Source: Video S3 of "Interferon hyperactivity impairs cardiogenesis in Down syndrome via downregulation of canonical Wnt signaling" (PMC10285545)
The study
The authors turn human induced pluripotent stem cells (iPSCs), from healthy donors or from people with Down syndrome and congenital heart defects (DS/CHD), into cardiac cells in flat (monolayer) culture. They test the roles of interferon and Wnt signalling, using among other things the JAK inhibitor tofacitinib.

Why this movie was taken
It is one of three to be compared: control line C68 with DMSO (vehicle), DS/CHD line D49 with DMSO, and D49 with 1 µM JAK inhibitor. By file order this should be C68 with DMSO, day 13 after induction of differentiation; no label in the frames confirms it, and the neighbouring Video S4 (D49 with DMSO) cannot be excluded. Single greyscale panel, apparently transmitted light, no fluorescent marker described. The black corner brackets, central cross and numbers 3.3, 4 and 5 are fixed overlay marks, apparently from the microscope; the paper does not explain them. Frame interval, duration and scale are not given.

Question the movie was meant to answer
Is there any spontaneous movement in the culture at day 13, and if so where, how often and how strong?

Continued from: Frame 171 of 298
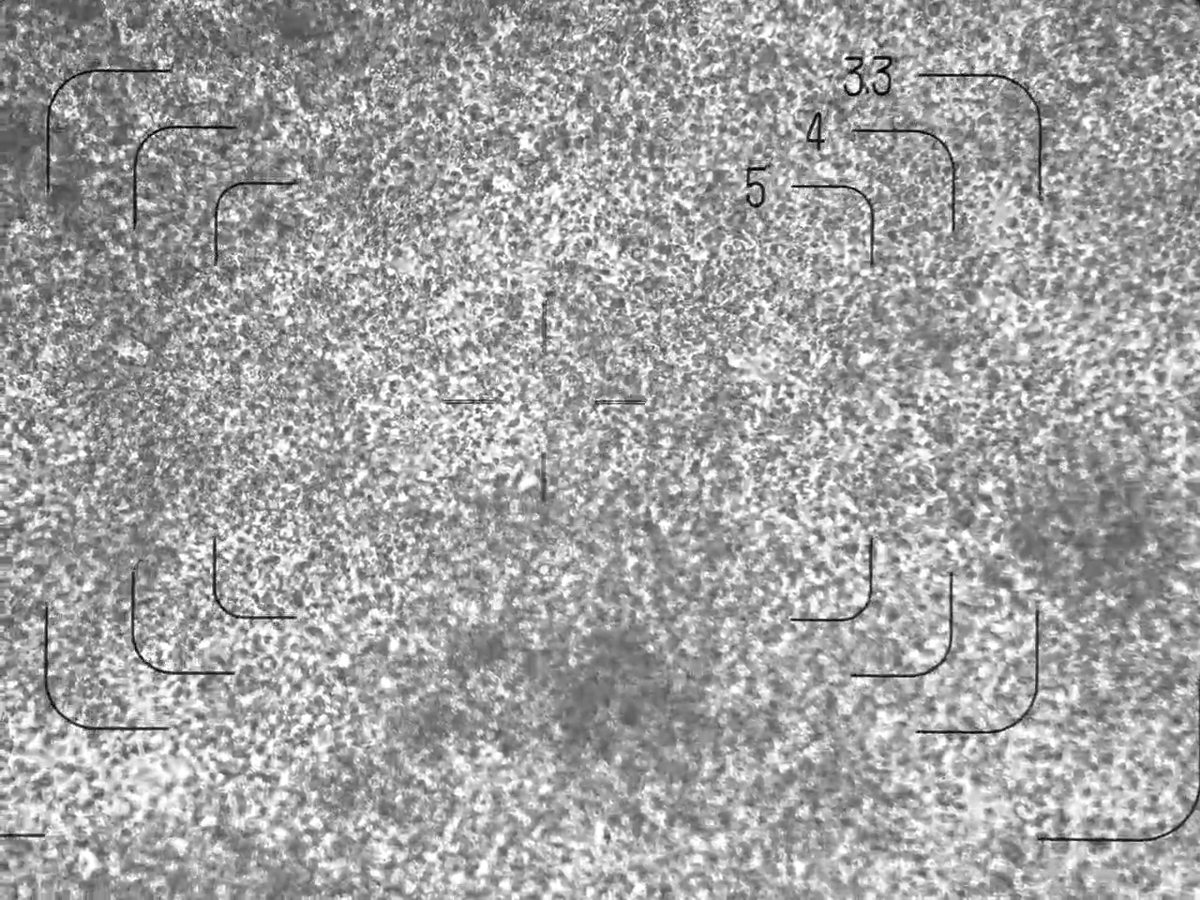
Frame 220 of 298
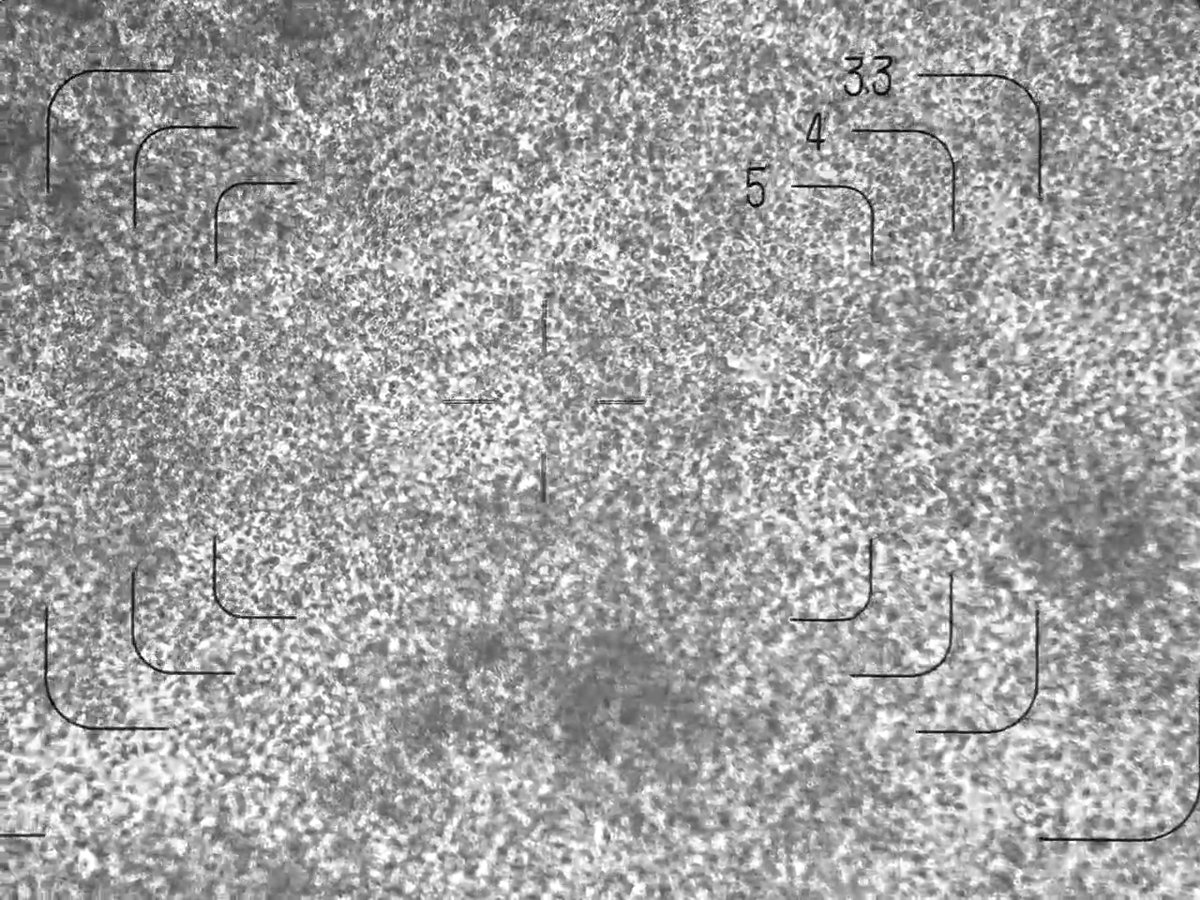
The sheet is beating as before, with no sign of tiring: peak pulls fall near frames 183, 199 and 216 and are as large as the earlier ones. After the beat at 199 the cells swing past rest until about 206–207, are still creeping back at 208, and rest only at about 211–213. By 214 the left-hand tissue is moving again, and by 216 the pull has reached the whole field, mainly toward its lower part. It is largest in a band from the left edge to above the centre, and the elongated cell just below the centre again moves little. The same coupled cardiomyocytes therefore probably still drive the motion, with passive neighbours carried along.

The interval varies by only a fraction of a frame, which fits one dominant pacemaker site and makes competing sites or failed beats unlikely. The sheet reaches rest before each beat, suggesting that relaxation is complete in time; calcium itself was not measured.

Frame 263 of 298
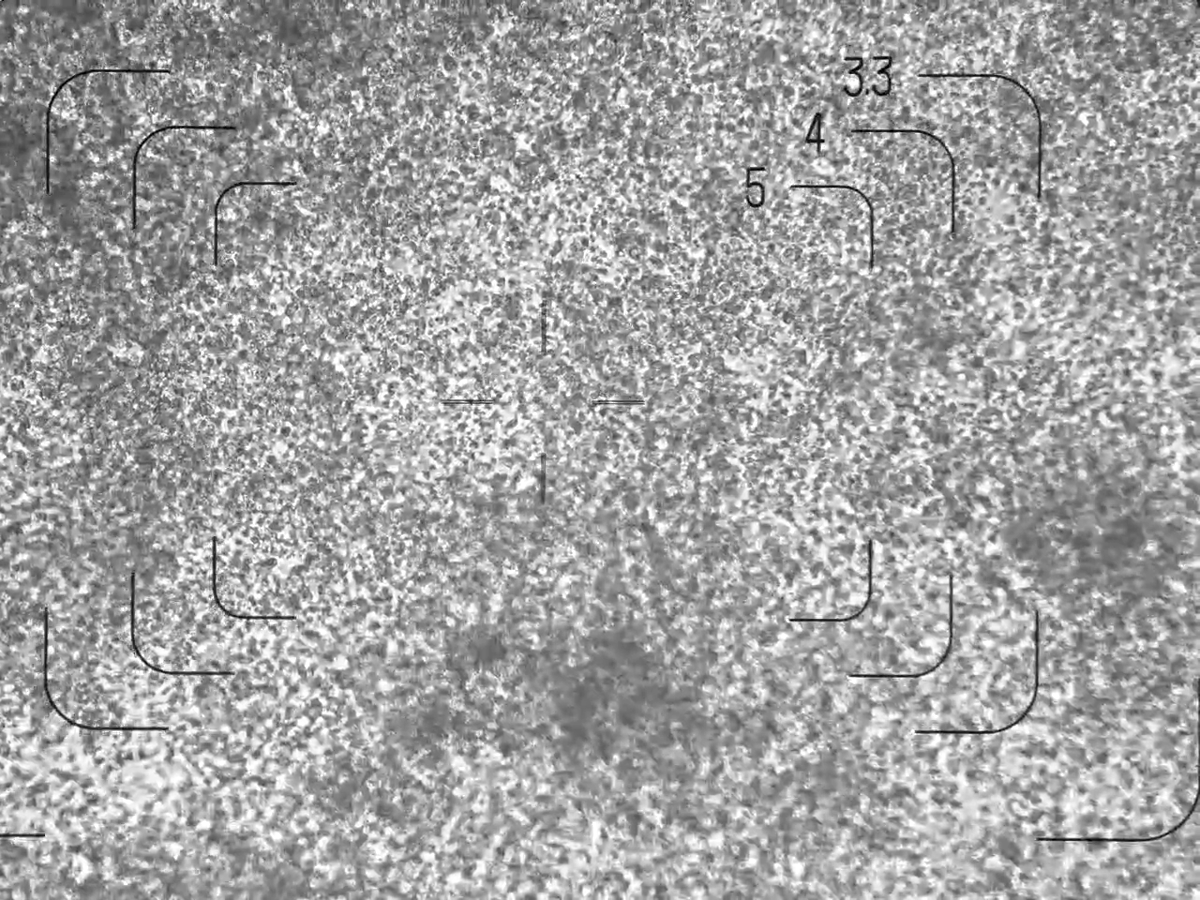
The sheet keeps its rhythm, with peak pulls near frames 232 and 248–249. By 249 the cells above and left of the centre have moved together toward the lower part of the field; they recoil through 251–253, then go beyond their resting position and reach the limit of this opposite swing at about 255–256. They creep back by about 260–262, and at 263 the left-hand tissue is just beginning to move again.

The elongated cell just below the centre again moves little, so the same coupled cardiomyocytes probably drive the beat against anchored or shortening tissue nearby. The unvarying order of pull, recoil, opposite swing and slow return suggests that each excitation takes a similar path through the same muscle.

The interval is still 16–17 frames, which supports a dominant pacemaker site. The rested tissue matches that of the previous stretch, with no visible remodelling or weakening. Regular beating shows functional muscle here, but cannot identify the line or treatment.

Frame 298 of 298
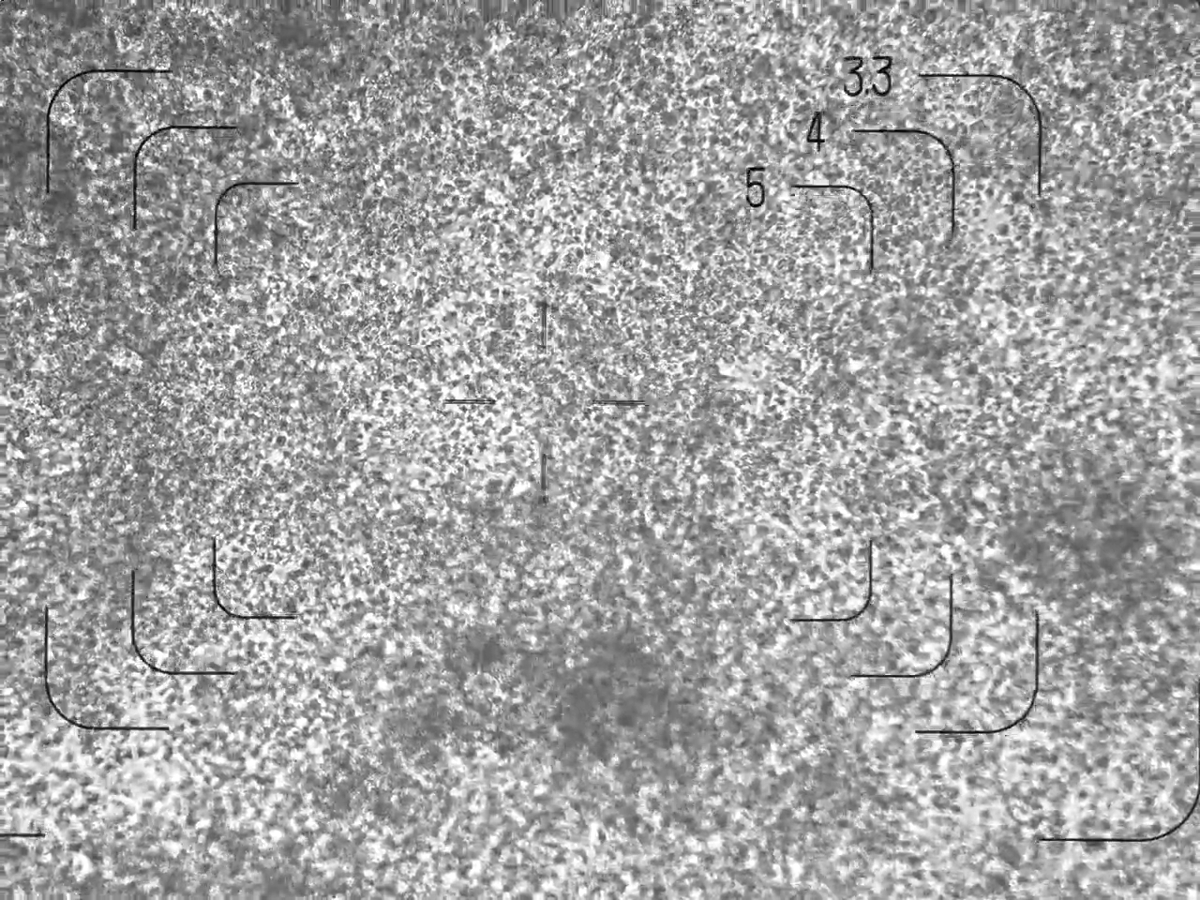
The sheet beats at about frames 265 and 281 and starts another beat as the movie ends. At 282 the cells above and left of the centre are pulled toward the lower part of the field. They recoil through 286, swing to the far side of rest by about 288–289, creep back, and are at rest only around 293–295. The left-hand tissue then begins the next pull at 296, and the whole field is displaced by 298, before relaxation.

The 16–17-frame interval and the size of the pull match those at the beginning, so the same coupled muscle is still recruited, with no fatigue and no extra beat of similar strength. The fast pull fits near-synchronous calcium release along a spreading excitation and the slower return fits calcium clearance with elastic recovery, though neither was measured. The elongated cell below the centre again barely moves, so the tissue between it and the cells above is still compressed.

The culture therefore beats spontaneously, regularly and over nearly the whole field, but the missing frame interval prevents a true rate, and beating alone cannot identify the line.

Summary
Cardiomyocytes in this dense sheet beat spontaneously throughout: 19 pulls, from about frame 2–3 to the one unfinished at frame 298, one every 16.4 frames, with none missed or added. Each begins at the left and lower left of the field, crosses it in one to two frames, and draws the tissue toward the lower part of the field. The cells then recoil, pass their resting position about six to seven frames after the pull begins, swing the opposite way by roughly half as far, creep back, and rest for only two or three frames before the next beat. A dominant pacemaker site probably depolarises gap-junction-coupled muscle; calcium would activate the sarcomeres, and calcium clearance plus elastic recovery restore the sheet. Passive neighbours are probably carried along.

Size, direction and order stay the same to the end, and the rested tissue shifts by less than 0.1% of the field's width, so there is no visible fatigue or remodelling.

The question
Yes, there is spontaneous movement. Nearly the whole field takes part. It is strongest in a band from the left edge to above the centre (about 1.3% of the field's width), still clear at the upper right, and weakest around and to the right of the dark lower-central patch (about 0.3%). It recurs every 16.4 frames, with intervals between 16.2 and 16.6. Its strength is consistent, but force and true displacement cannot be given without a scale.

The movie answers presence and regularity clearly, location partly (the moving region may include passive cells), and rate only in frames. At 25–30 frames per second, a guess, it would be roughly 90–110 beats per minute. For comparison, the neighbouring file mmc5 moves weakly, in about a quarter of the field and about every 36 frames, whereas mmc6 moves widely about every 12. That would fit the order control, D49 with vehicle, D49 with JAK inhibitor, but beating does not identify the line, and one field each cannot test interferon, Wnt or JAK effects.

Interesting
1. Each beat has a second, opposite movement past the resting position, which also runs from left to right. I am confident of the motion and unsure of the cause: it could be muscle relaxing at different times in different places, a pull from outside the field, or release of tension held in the sheet. Fast and slow relaxation phases are known in other iPSC-cardiomyocyte sheets (PMC7511828). Calcium imaging with tracked displacement over a wider field, then slowing SERCA or the sodium–calcium exchanger, would separate these.

2. The rhythm is very even and the pull always starts on the same side, which suggests one dominant pacemaker site to the left or lower left, probably outside the field. No cycle is an exact copy of another, so the evenness does not come from looped frames. In other sheets mechanical order did not always follow electrical order (PMC7511828), so voltage mapping is needed to locate the origin; ablating it or blocking HCN channels would test its role.

3. Cells above the centre move about three times as far as the elongated cell below it, so the tissue between is shortened by about 3%. This could mark a contracting focus or firm anchorage, perhaps by fibroblast-like cells. I am confident of the gradient, but not of the explanation. Traction force microscopy, followed by troponin T and vimentin staining of the same field, would distinguish them.

